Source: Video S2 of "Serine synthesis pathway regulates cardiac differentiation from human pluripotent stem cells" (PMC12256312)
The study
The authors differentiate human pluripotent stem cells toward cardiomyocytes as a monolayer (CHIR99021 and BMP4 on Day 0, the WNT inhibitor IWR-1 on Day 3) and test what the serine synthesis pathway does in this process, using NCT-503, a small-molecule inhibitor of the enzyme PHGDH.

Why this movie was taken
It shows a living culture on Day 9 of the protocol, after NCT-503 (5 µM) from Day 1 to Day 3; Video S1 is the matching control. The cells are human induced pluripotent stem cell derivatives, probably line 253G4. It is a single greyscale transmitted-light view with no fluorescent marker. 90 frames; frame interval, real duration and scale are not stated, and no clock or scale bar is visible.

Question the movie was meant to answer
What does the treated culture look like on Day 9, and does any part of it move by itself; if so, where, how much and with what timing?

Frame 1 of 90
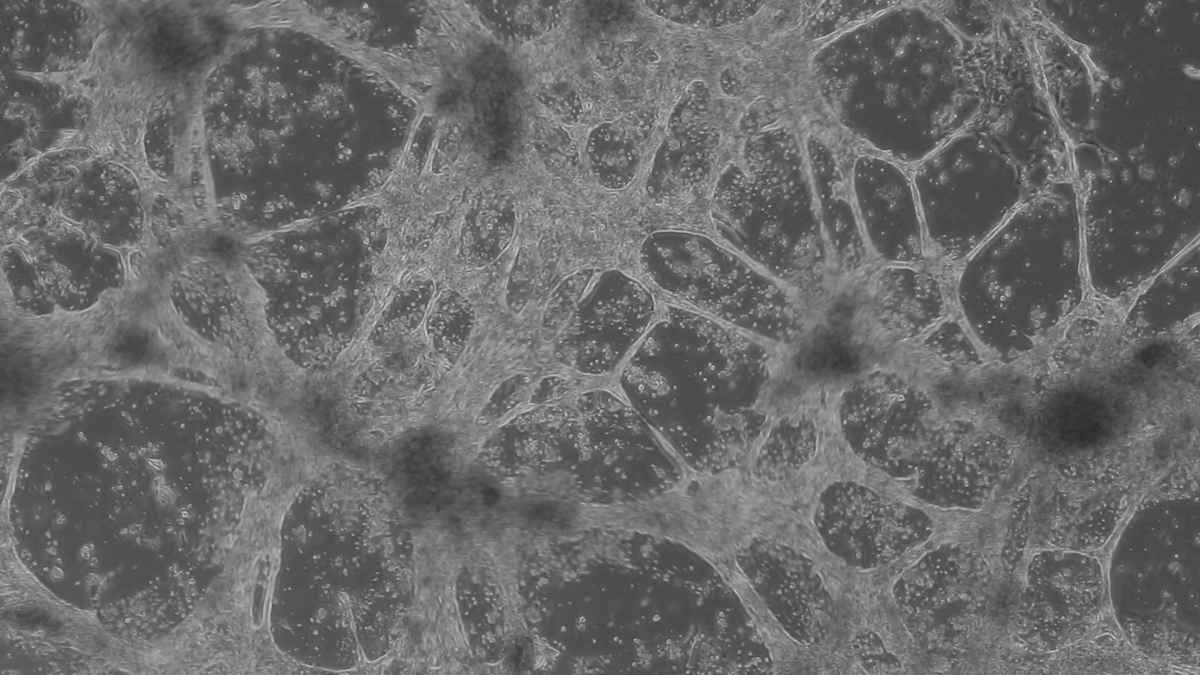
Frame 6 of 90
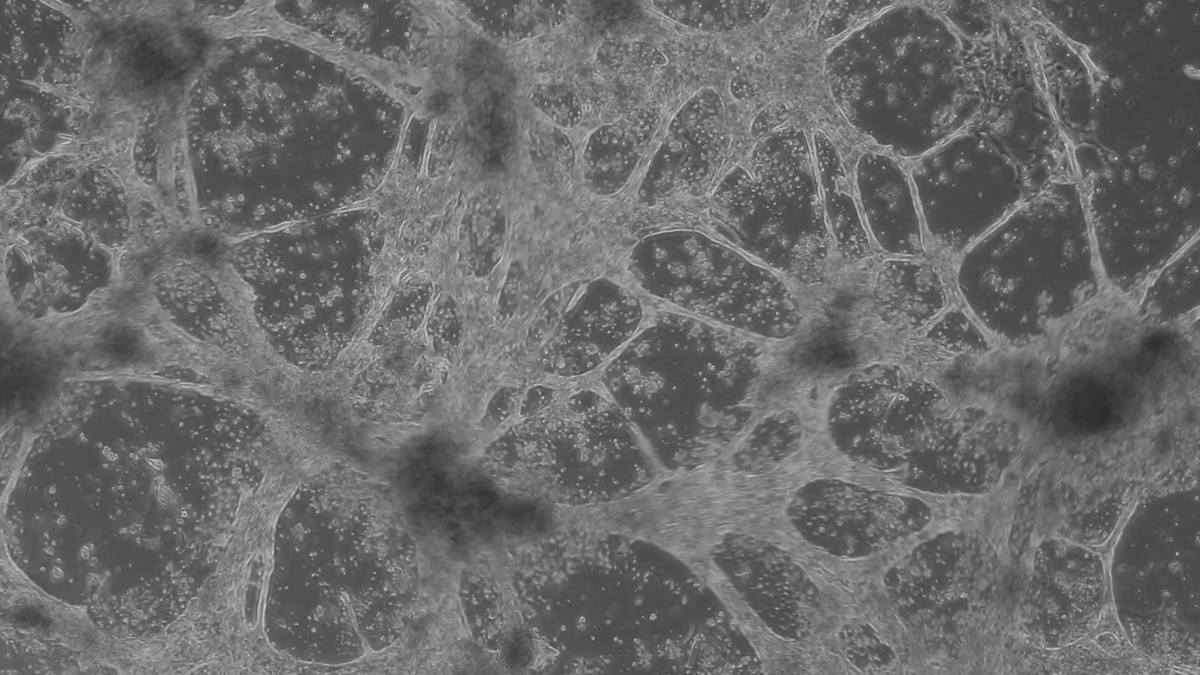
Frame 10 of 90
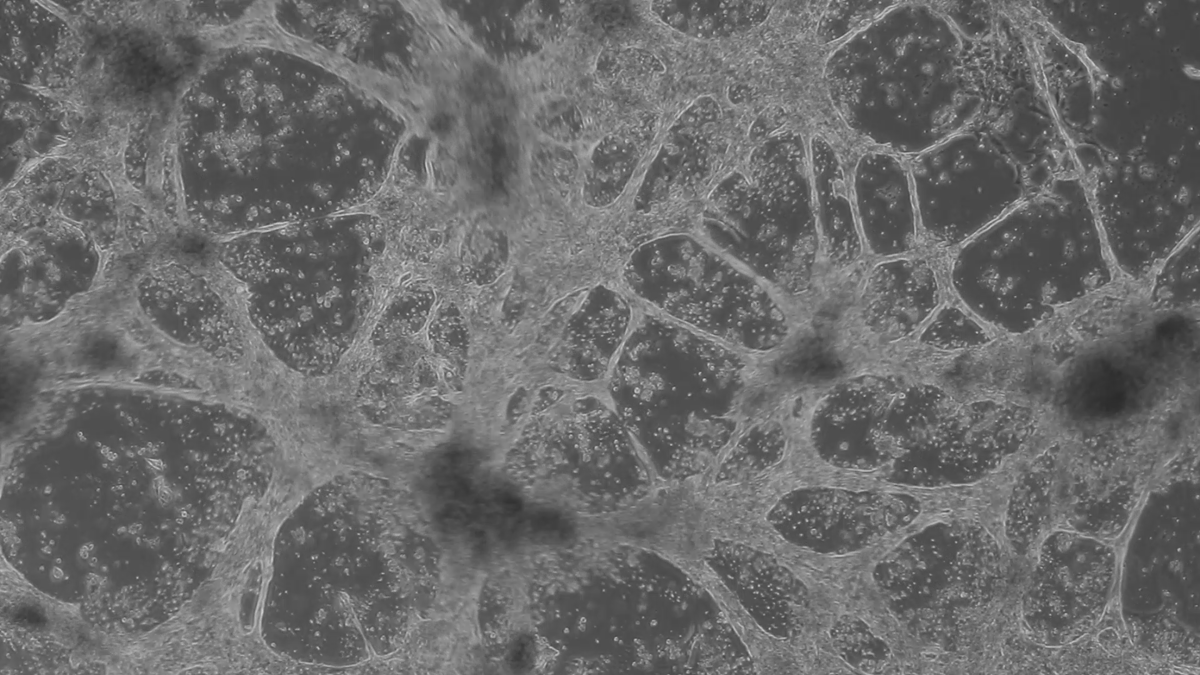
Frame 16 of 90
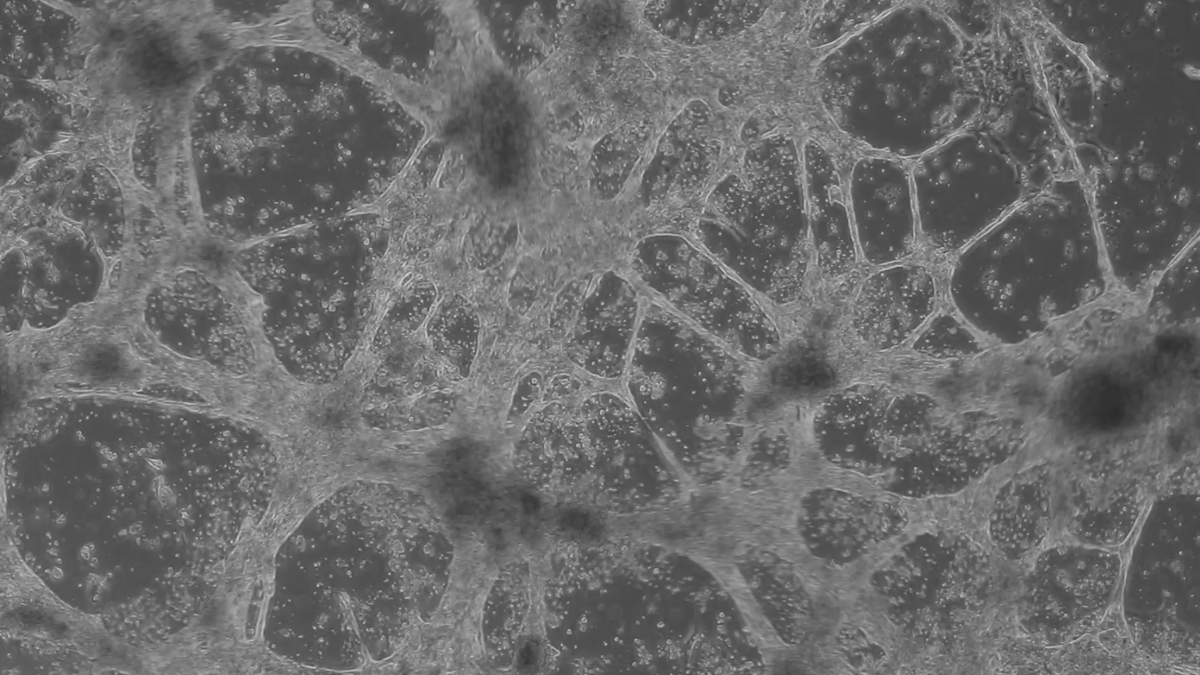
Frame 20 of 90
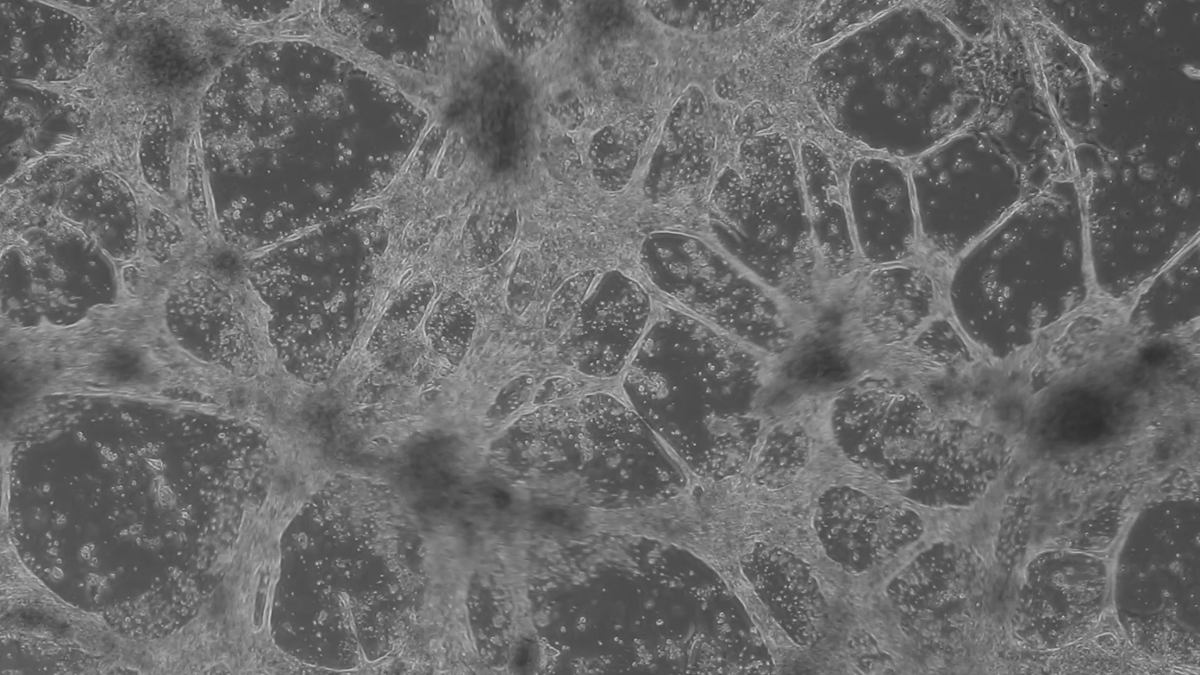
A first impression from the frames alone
A closed tissue ring in the field could carry a circulating wave, one turn per beat. Seen: the bridge is shortest near frames 1, 22, 43 and 64; the lower mound packs next; the adjoining sheet shortens toward it; the upper mound is densest near 16, 37, 59 and 80; then the bridge shortens again. Some part of the network moves at every moment, with no shared rest. Established: re-entry needs a closed path whose conduction time about equals the cycle length, and it leaves no interval when the whole circuit is quiet. Inference: this ring is a specific circuit in the field, sharper than the general re-entry idea in the summary. The return leg from the upper mound over the top bands to the bridge is not resolved in the stills, so a pacemaker in or beyond the bridge explains the rest equally well.

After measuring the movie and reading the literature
Ring timing does not fit one circulating beat
In this one movie of beating heart cells, the left side of a tissue ring shortens from bottom to top, not top to bottom as one wave circling the ring would require, so several-way spread from near one corner fits better, though part of the ring could not be measured.

The treated Day-9 culture is a beating network of bands, sheets and dark mounds around bare gaps. The first reader proposed that a ring at the left carries one circulating contraction per beat. The near-side timing is right; the circuit is not supported. The decisive tests, voltage mapping and cutting the ring, cannot be run here, and half of the top band could not be tracked.

Motion repeats about every 21 frames. In 4 of 4 beats the bridge from the left junction to the lower mound shortens first, near frame 2, then the stretch into the sheet near 8, the sheet at 14 and the stretch to the upper mound near 15.5. Patch matching repeats the bridge value in 4 of 4, and mound darkness gives the same order. At least 73% of the movable area moves in every frame.

A circulating wave must then cross the top and descend the left side, passing the column between about frames 21 and 2. The column is instead shortest at 5-10 in 4 of 4 beats by two trackers, and after the limb below it in 4 of 4 by flow tracking. The lag is clear in three beats (over 6 frames) and small in one (1.6). A synthetic circulating wave passes through the same analysis as one-way; synthetic two-way spread gives the order seen.

Three results do not help this reading. A fixed-template tracker put the limb near 20 in 2 of 4 beats, though its junction match was poor. A better one gave 3.1, but in only one beat. And the top-left mound's areal strain peaks at 20.4, as if a front arrived from the band. One front could therefore reach that corner from the right while another climbs the left leg.

Around the junction, timing is later in 7 of 8 directions, two of them on few points, and earlier straight up along a gap edge. Outward spread fits better (0.78) than rotation about the ring (at most 0.62), but whole-field fits place the centre lower left of the junction. I give a focus at or near the junction 0.6. Overlapping beats would explain the missing rest; that is inference.

The probable control sweeps once per 31 frames with quieter intervals. One movie per condition, with no frame interval or scale, allows no treatment effect or speed.

The text and figures examined report only that cells beat. Two-way spread from one site and true circulation in human cardiac rings are already published (PMC7070090).

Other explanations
(1) One wave round the named ring: 0.08. For: right arm spans about 19 of 21 frames; band mid (19.5) and top-left mound (20.4) could continue it. Against: column at 5-10 in 4 of 4 beats by two trackers, outside the required window; limb first in 4 of 4 by flow.

(2) Mixed case, a front from the right arm reaching the top-left corner and meeting a front climbing the left leg: not separable from the main reading, because the left band is unresolved; counted within it.

(3) Smaller loop round the little holes beside the sheet, returning by the thin strip: 0.12. For: strip areal strain 21.5 then 2.0; early values above the junction. Against: amplitude 0.02-0.03; a length along the same path gives 10.7; sheet left limb unresolved. Near half a cycle from its neighbour, as passive stretch would give.

(4) Wave entering from outside at lower left: 0.15. For: whole-field centres. Against: lower-left tissue reads later than the junction, on few points.

(5) Artefact: about 0.05 for passive stretch misplacing the left-leg order; drift or splicing is excluded as the cause of the rhythm.

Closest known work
Nearest: PMC7070090 (passages opened), hiPSC-cardiomyocyte rings. Its zero-wave model case starts at one site, runs both ways round the ring and annihilates; its re-entrant case has no long rests. Same: a closed loop of hiPSC cardiomyocytes. Differs: calcium imaging in engineered rings; here contraction in a self-formed Day-9 network. Left as new: only this one example in an unshaped culture.
PMC10850789 (passages opened): travelling waves in designed 2D loops, 220 against 32 beats per minute. Differs: true circulation.
PMC4452796 (passages opened): spontaneous re-entry in rat monolayers with uneven delay. Differs: species, mapped core.
PMC7511828, PMC7031392 (not opened; listings).

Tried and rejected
An areal-strain map smoothed across the gaps seemed to show a full turn round the ring; the closing arc lay on gap edges. Winding number on a hand-drawn path gave -2 from areal and +1 from along-path strain, set by amplitude nulls and poor tracking, so it was not used either way. Whole-movie tracks drifted; later maps restart at each beat. Fixed-template matching failed at the junction; updated templates failed on the column. Checks were code errors.

